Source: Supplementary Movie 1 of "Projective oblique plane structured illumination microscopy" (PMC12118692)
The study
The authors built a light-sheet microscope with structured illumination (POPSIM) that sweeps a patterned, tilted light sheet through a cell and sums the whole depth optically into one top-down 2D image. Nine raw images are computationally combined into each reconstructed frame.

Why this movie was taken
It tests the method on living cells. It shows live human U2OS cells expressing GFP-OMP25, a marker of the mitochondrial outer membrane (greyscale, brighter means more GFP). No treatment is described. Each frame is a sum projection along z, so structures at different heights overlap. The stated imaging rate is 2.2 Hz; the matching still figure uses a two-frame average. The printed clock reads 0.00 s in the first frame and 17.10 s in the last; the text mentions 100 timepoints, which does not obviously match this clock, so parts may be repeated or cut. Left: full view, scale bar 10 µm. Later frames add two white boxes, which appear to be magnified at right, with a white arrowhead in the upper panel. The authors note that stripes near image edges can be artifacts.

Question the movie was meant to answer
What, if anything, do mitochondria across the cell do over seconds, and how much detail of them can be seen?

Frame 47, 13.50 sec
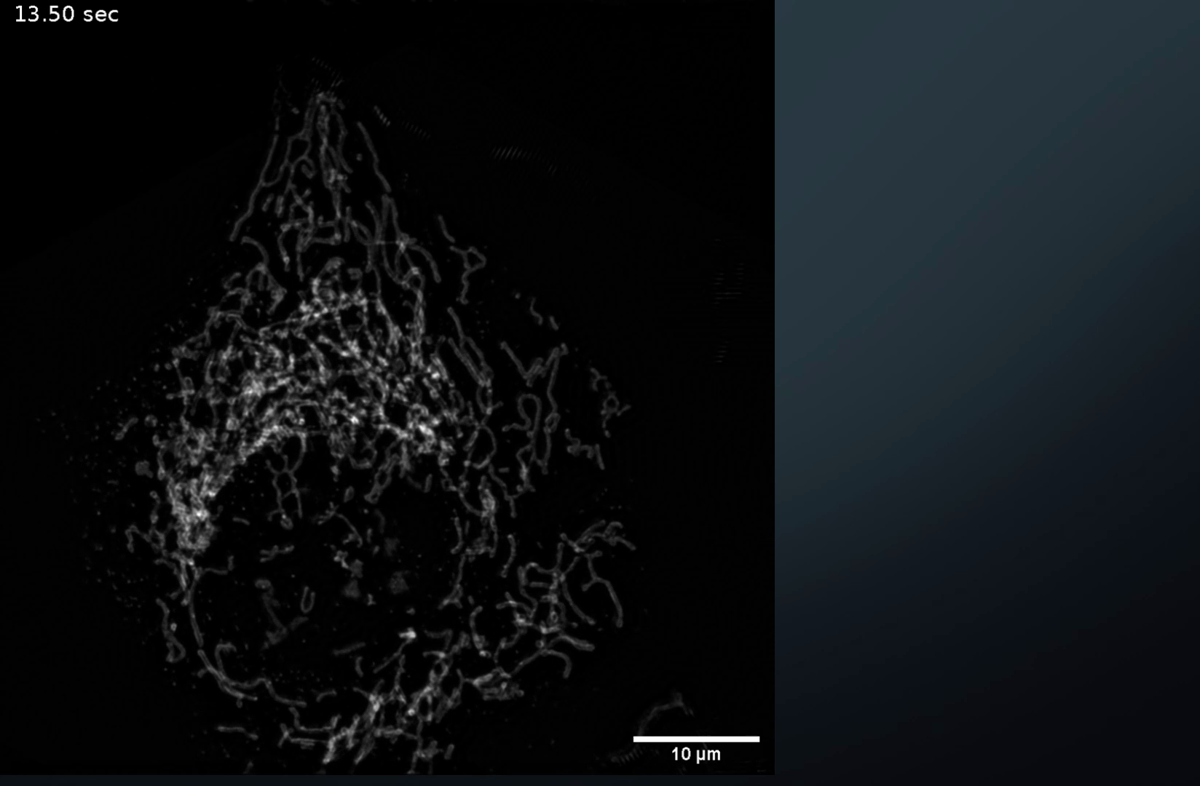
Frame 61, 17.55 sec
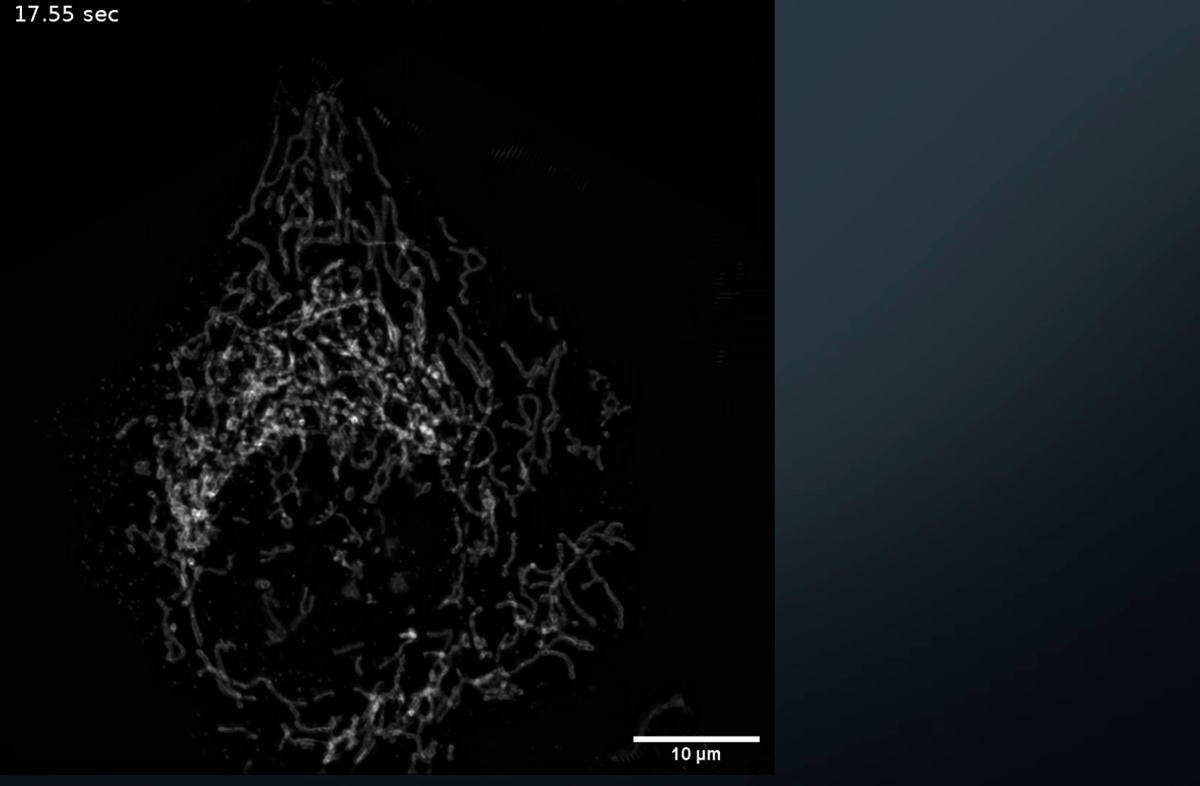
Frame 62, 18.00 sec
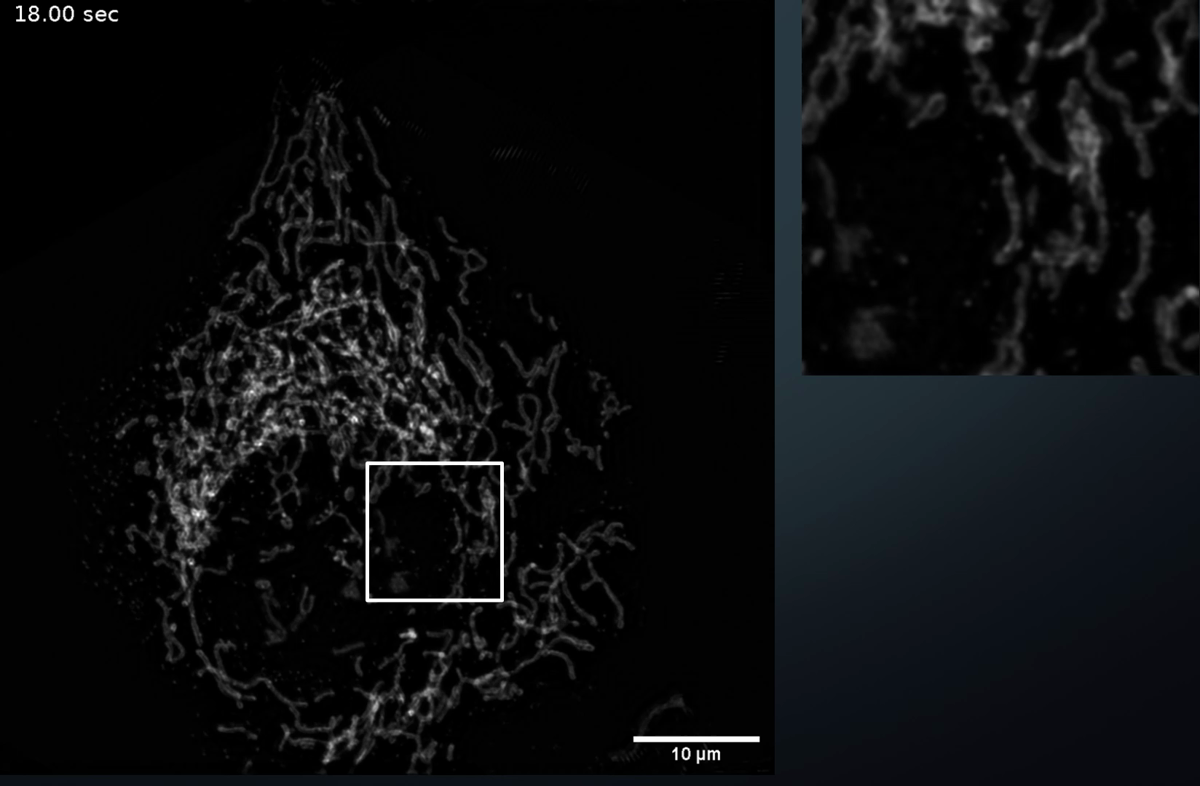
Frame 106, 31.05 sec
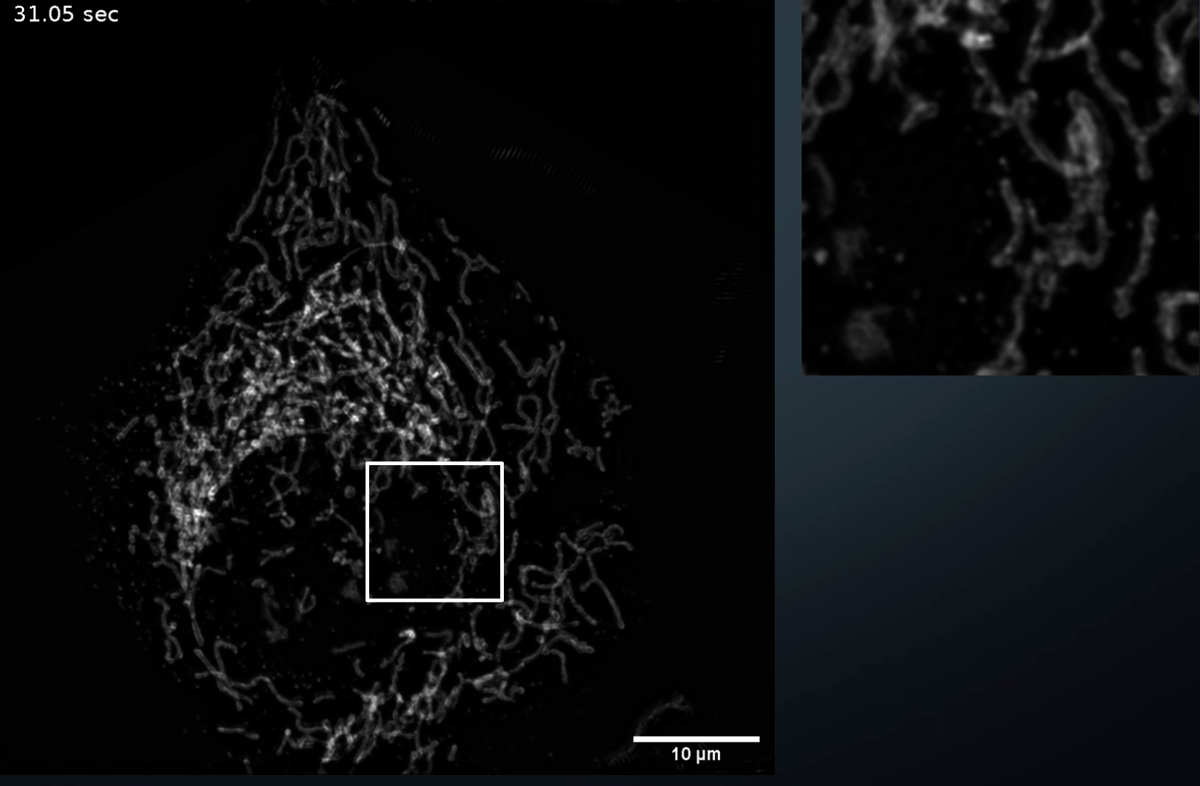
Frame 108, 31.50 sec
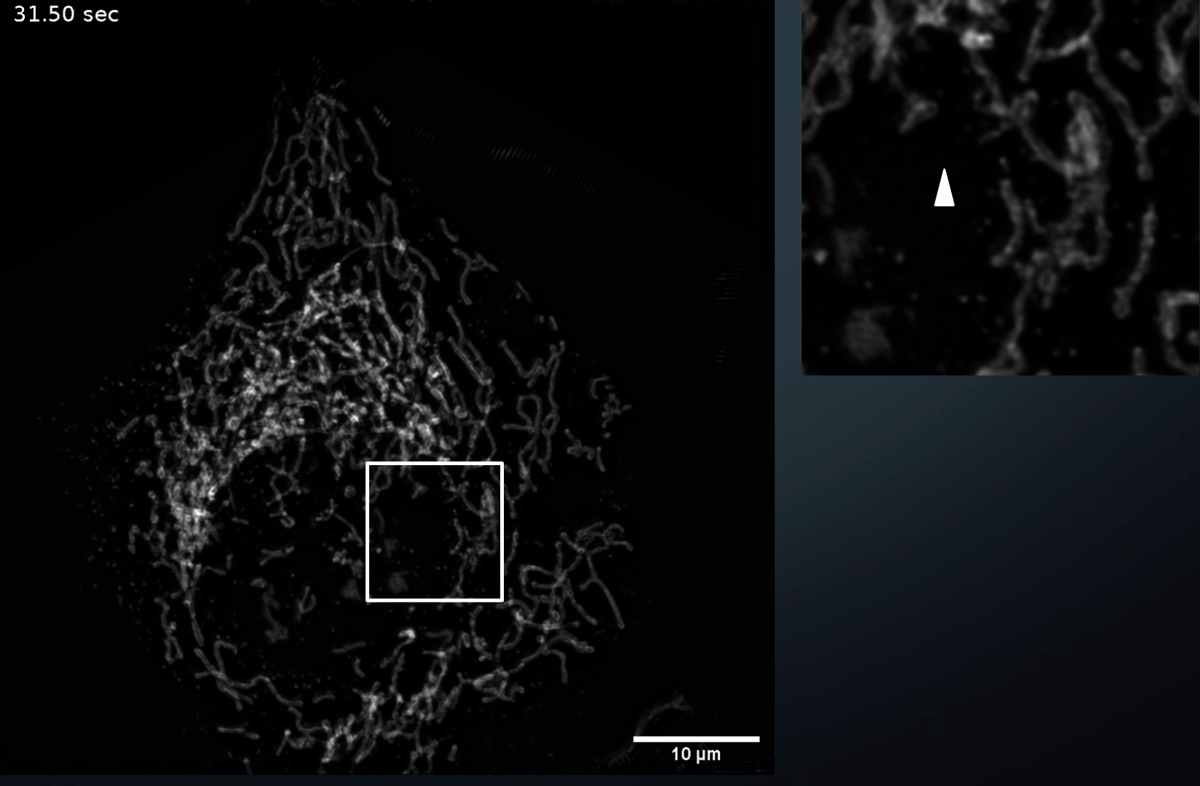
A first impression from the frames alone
Candidate division followed by a change of partner: the separated rod meets a different mitochondrion. Seen: one arm of the U loses its link within about a second near 3.6 s and stays as a short rod. The rod then lies against the upper rim segment by about 23 s, makes a V with it at 24-27 s, and seems to bridge toward the cluster by about 31 s. Inference: if this is one rod throughout, a possible division product reaches a new partner within about 20-28 s. Projection overlap could create both the break and the contacts, and no matrix mixing is measured.

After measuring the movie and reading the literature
Mitochondrial rod breaks off, then meets same cluster
In one cell, one mitochondrial rod about 1 µm long visibly separated from a cluster beside the nucleus, lay against a neighbour about 15 s later, then became linked again (more weakly) to the cluster it had left before separating once more, so the movie does not show a lasting change of partner.

This is one rod in one cell, and the tests that would settle it (depth, content mixing, Drp1) cannot be run on this movie. The first reader saw the rod split from a U-shaped mitochondrion and meet a different one, and proposed division followed by a change of partner. The split and the meeting are in the pixels. A lasting change of partner is not.

The movie is a single 44 s series of 98 steps, replayed two and a half times. I measured the magnified inset and the left view, two displays of the same reconstruction. At the start the rod is continuous with the right-hand cluster: the weakest point of the link is 0.66 of the rod's brightness. It drops to 0.11 after 3 s and to 0.04 from 9 to 18.5 s. Three unbroken tubules never fell below 0.42, and a visible gap between two other mitochondria reads 0.17. Because the microscope sums the whole depth, a change of height alone explains this gap poorly; a thin, dim tether remains possible.

From about 18.9 s the rod lies so close to the rim segment that the two are not resolved. Its lower end reaches the cluster at about 26 s. The still frames stopped soon after. Next, the gap between rod and rim partly reopens while the cluster link stays, giving back the U seen at the start, and at about 38.5 s that link is lost again. Among 54 initially unlinked neighbouring pairs in the inset, this was the only one to become linked later by the same rule, though the rule was chosen afterwards.

Several results count against a simple return. The second link is weaker (0.35-0.46). Only 31% of steps at 29-35 s reach 0.4. Some rows between rod and rim stay joined, and the two merge again at 35-38 s. The cluster is a tangle, so overlap may supply the second link. A brightness test for overlap at the rim did not decide.

The best reading is reversible separation, by fission and fusion or by a connection that thins below detection. Scission and membrane rejoining are inferred, each a little under even odds.

The source paper mentions only rapid protrusion and retraction, and Fig. 4 enlarges another region. Fission soon followed by fusion is already the commonest sequential pattern in HeLa cells, and U-2 OS cells show frequent fission and fusion at shared ER-marked sites. What is left is finer timing of one example. The other movie shows ER and cannot test it.

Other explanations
1. Division followed by fusion with a new partner (first reader). For: rod and rim are unresolved for about 10 s and again at 35-38 s, and the gap between is only partly reopened. Against: cluster link returns, and the rod-rim gap widens from 0.84 to 0.44. Lasting transfer 0.07; a brief fusion with the rim is not excluded, about 0.1.

2. No scission: a thin or dim tether persisted. For: faint link of 0.11 at 3-8.6 s; thin tubules that extend and retract are known. Against: 0.04 from 9 to 18.5 s, lower than a visible gap between two other mitochondria (0.17). Likelihood 0.35.

3. Rod always separate; both U shapes are projection overlap. For: crowded cluster, sum projection, weaker second link. Against: smooth bend without a bright crossing at 0-0.9 s. Likelihood 0.2.

4. Reconstruction or editing artefact. For: the paper reports jitter between subsequent frames; some inset steps are duplicated. Against: changes last many steps and unbroken controls stay at or above 0.42. Likelihood 0.05.

Overlap versus fusion at the rim: contact brightness (maximum 70, versus 67 before and 61 after) does not decide.

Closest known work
Nearest: PMC3359327 (opened): whole-cell tracking in HeLa and MEF cells. Fission followed by fusion ('run and kiss') is the most frequent of four sequential patterns (0.41 in HeLa), with an example separating at 45 s and re-fusing at 60 s. Same: loss and regain of a link within tens of seconds. Left as new here: only finer timing (0.45 s) of one example, in U2OS.

PMC9725753 (opened): U-2 OS cells with photoconvertible OMP25; 0.17 fission and 0.25 fusion events per mitochondrion per minute; fission and fusion machineries share ER-marked nodes; 74% tip-to-middle fusion. Same cell line and outer-membrane anchor; it measures mixing, which this movie lacks.

PMC7478960 (opened): thin tubules extend and retract; supports the tether rival.

PMC10184899 (opened in part): 4D tracking of fission and fusion; resolves depth.

PMC2782089 and PMC7147108 were tried but not available.

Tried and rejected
Replayed loops not counted as repeats. Tracked-seed link values, which lost the rod at steps 55, 60 and 62, replaced by a fixed seed. 'Right rod' control left its box. A lower-box control intended as unbroken turned out to span a visible gap, so it serves as a gap control. First pair test used a threshold this event itself does not meet; redone with one rule for all pairs, chosen after seeing the event. First inset registration had the wrong scale (replaced). Additive-brightness overlap test inconclusive.

